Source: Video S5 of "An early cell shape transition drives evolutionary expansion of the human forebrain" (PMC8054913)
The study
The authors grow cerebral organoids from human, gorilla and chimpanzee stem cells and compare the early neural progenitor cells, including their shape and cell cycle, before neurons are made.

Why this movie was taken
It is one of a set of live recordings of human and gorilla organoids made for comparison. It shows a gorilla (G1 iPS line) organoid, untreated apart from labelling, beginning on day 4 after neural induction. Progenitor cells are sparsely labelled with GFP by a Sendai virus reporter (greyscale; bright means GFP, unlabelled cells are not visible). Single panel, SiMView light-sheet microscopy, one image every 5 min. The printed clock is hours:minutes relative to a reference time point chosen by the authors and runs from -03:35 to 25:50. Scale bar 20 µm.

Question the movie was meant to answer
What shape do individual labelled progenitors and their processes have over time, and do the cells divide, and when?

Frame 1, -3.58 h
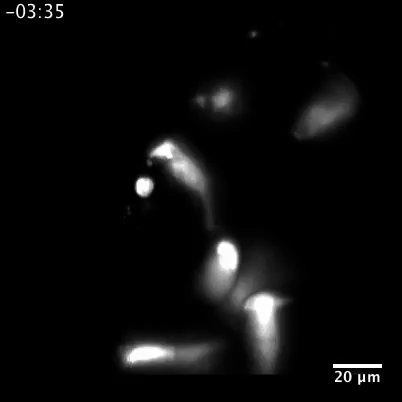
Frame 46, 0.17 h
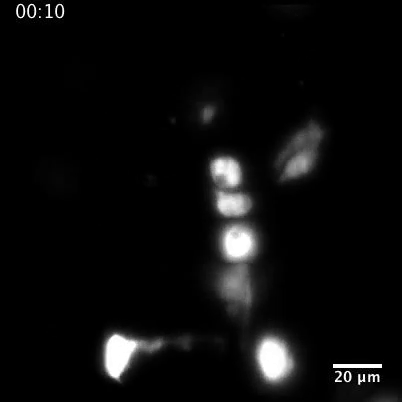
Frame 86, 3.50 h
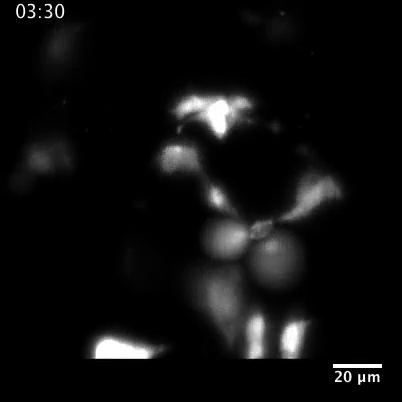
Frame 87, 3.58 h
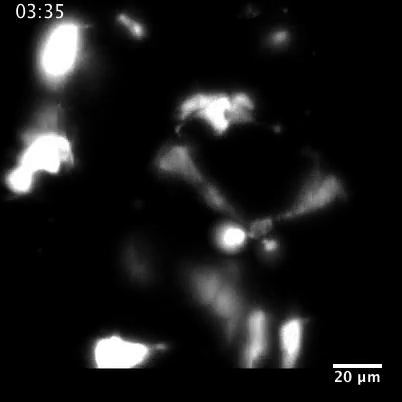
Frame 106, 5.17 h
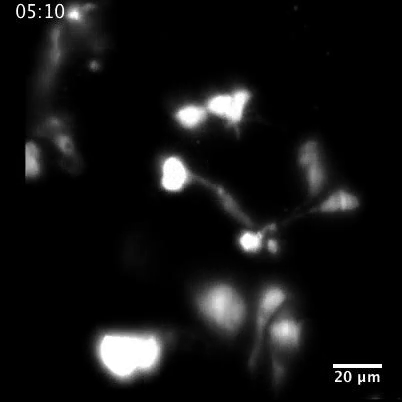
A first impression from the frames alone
The central progenitor appears to divide along its radial axis, and its two daughters take different routes. Seen: at 00:10 the daughters are stacked one outside the other along the line to the meeting point, so the cleavage plane looks roughly parallel to the presumed apical surface. The inner daughter then shows a tether to the meeting point, while the outer one stretches away to the neighbouring bright lobes. The stout oval, dividing about 15 min later, instead gives side-by-side daughters. The late divisions (22:50, 24:10) also leave bodies in radial file, though these may have reordered. Established: expanding neuroepithelia usually divide so that both daughters keep apical contact. Inference: oblique or radial divisions may be tolerated here if the outer daughter can reattach.

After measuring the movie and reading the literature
Cut-off daughter cell may regrow its inner foot
In one family of cells in a gorilla brain organoid, a progenitor appears to split so that one daughter loses its visible link to the inner meeting point, and about five hours later a process that seems to be its own grows back there before a cell on that process divides.

The needed tests come first: the 3D division axis, an apical marker and the full z-stack are not available here, so loss of contact is an inference from one view of one lineage.

The observation itself holds. The central progenitor rounds up just outside the point where labelled processes meet and splits at 00:05-00:10 with one daughter outside the other. The daughter axis is 11-20 degrees from vertical over three frames; the line to the meeting point, set by eye, is about 17 degrees. A second cell in the field separates 10-15 minutes later on an axis about 60 degrees from vertical, so the view does not make every division look radial. Of four divisions measured, two are near radial, one oblique and one near perpendicular to its process.

The inner daughter soon has a tether to the meeting point. The outer one separates and lies among bright neighbours. For about four hours a scan that detects the inner tether finds no continuous process from it, apart from isolated hits near other cells.

The first reader's window stopped too early. From about 02:30 the outer daughter probes sideways; from about 05:10 a thin process advances toward the meeting point, 36 um net in 2.5 hours, with a stall and reversals. It ends in a swelling that is present hours later. The cell on that process divides at about 22:50, near radially; its sister divides obliquely at about 24:10.

The best reading is loss and regrowth of an inner process. A thread outside the plane could have persisted, and ownership was followed by eye through a crowded interval, though the authors' arrowheads agree. Cause and mechanism are untested.

Other movies are mixed. Human S4 probably shows a similar sequence, with overlapping cells. Human S2 speaks against generality: an oblique division leaves both daughters tapered inward within about an hour. Gorilla S3 is not measurable; S1 was not viewed.

Figure S3 displays this same family, including the outer daughter without an inner process at 02:35 and with one at 08:20, but to show cycle length and process width. The principle is known: a review reports that early daughters detached in division regenerate the endfoot, citing Fujita et al. 2020, which I could not read. In human neuroepithelium 36 of 38 divisions had a perpendicular cleavage plane. What is left is a candidate example in a gorilla organoid: a new case of a known kind.

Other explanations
1) The outer daughter kept a thin thread out of the displayed plane (0.25). For: blurred cells, brightness jumps. Against: about 4 h without it while an equally thin process is later detected; tip advances after a detour. Not excluded.
2) The true axis is planar on a small curved lumen and only looks radial (0.25). For: single view. Against: only the inner daughter is visibly tethered at first. Not excluded.
3) The process belongs to a bright neighbour (0.15). For: contact at frames 84-107. Against: continuity by eye and Figure S3 arrowheads.
4) Sisters exchanged identity after 8 h (0.15); affects only which one divides at 22:50. Processes lie side by side in frames 150-312.
5) Imaging, viral or culture stress misorients division (cannot tell). The cells still complete a cycle of about 23-24 h, within the paper's plotted gorilla range.

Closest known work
Nearest opened: PMC7892903 (review): in early neuroepithelium, a daughter detached from the apical surface during division regenerates its apical endfoot, citing Fujita et al. 2020, and this is not seen at neurogenic stages. Same: stage, detachment, regrowth. Differs: one ape organoid lineage here, without markers. Fujita et al. itself was not found in PMC and not read.
PMC5290330 (opened): human neuroepithelial cells retract and regrow the basal process; 36 of 38 divisions had a perpendicular cleavage plane. Same: live single cells, human tissue and organoids. Differs: basal, not apical, process.
Abstracts only: PMC5110243 and PMC12179144, PMC12871468.
Left as new: only a candidate example of this known behaviour in a gorilla organoid, with a rough time course.

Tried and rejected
Stout oval: large box merged neighbours, redone with a tight box. S3 axis not separable. Hidden outer tether sought in log-scaled images and row scans, none continuous; isolated hits near the right-hand cells rejected. Unequal division by size or brightness not supported. Fate of the outer daughter of the 22:50 division not resolved: two processes reach the meeting point by the last frames but owners were not assigned. Species comparison rejected, too few divisions.

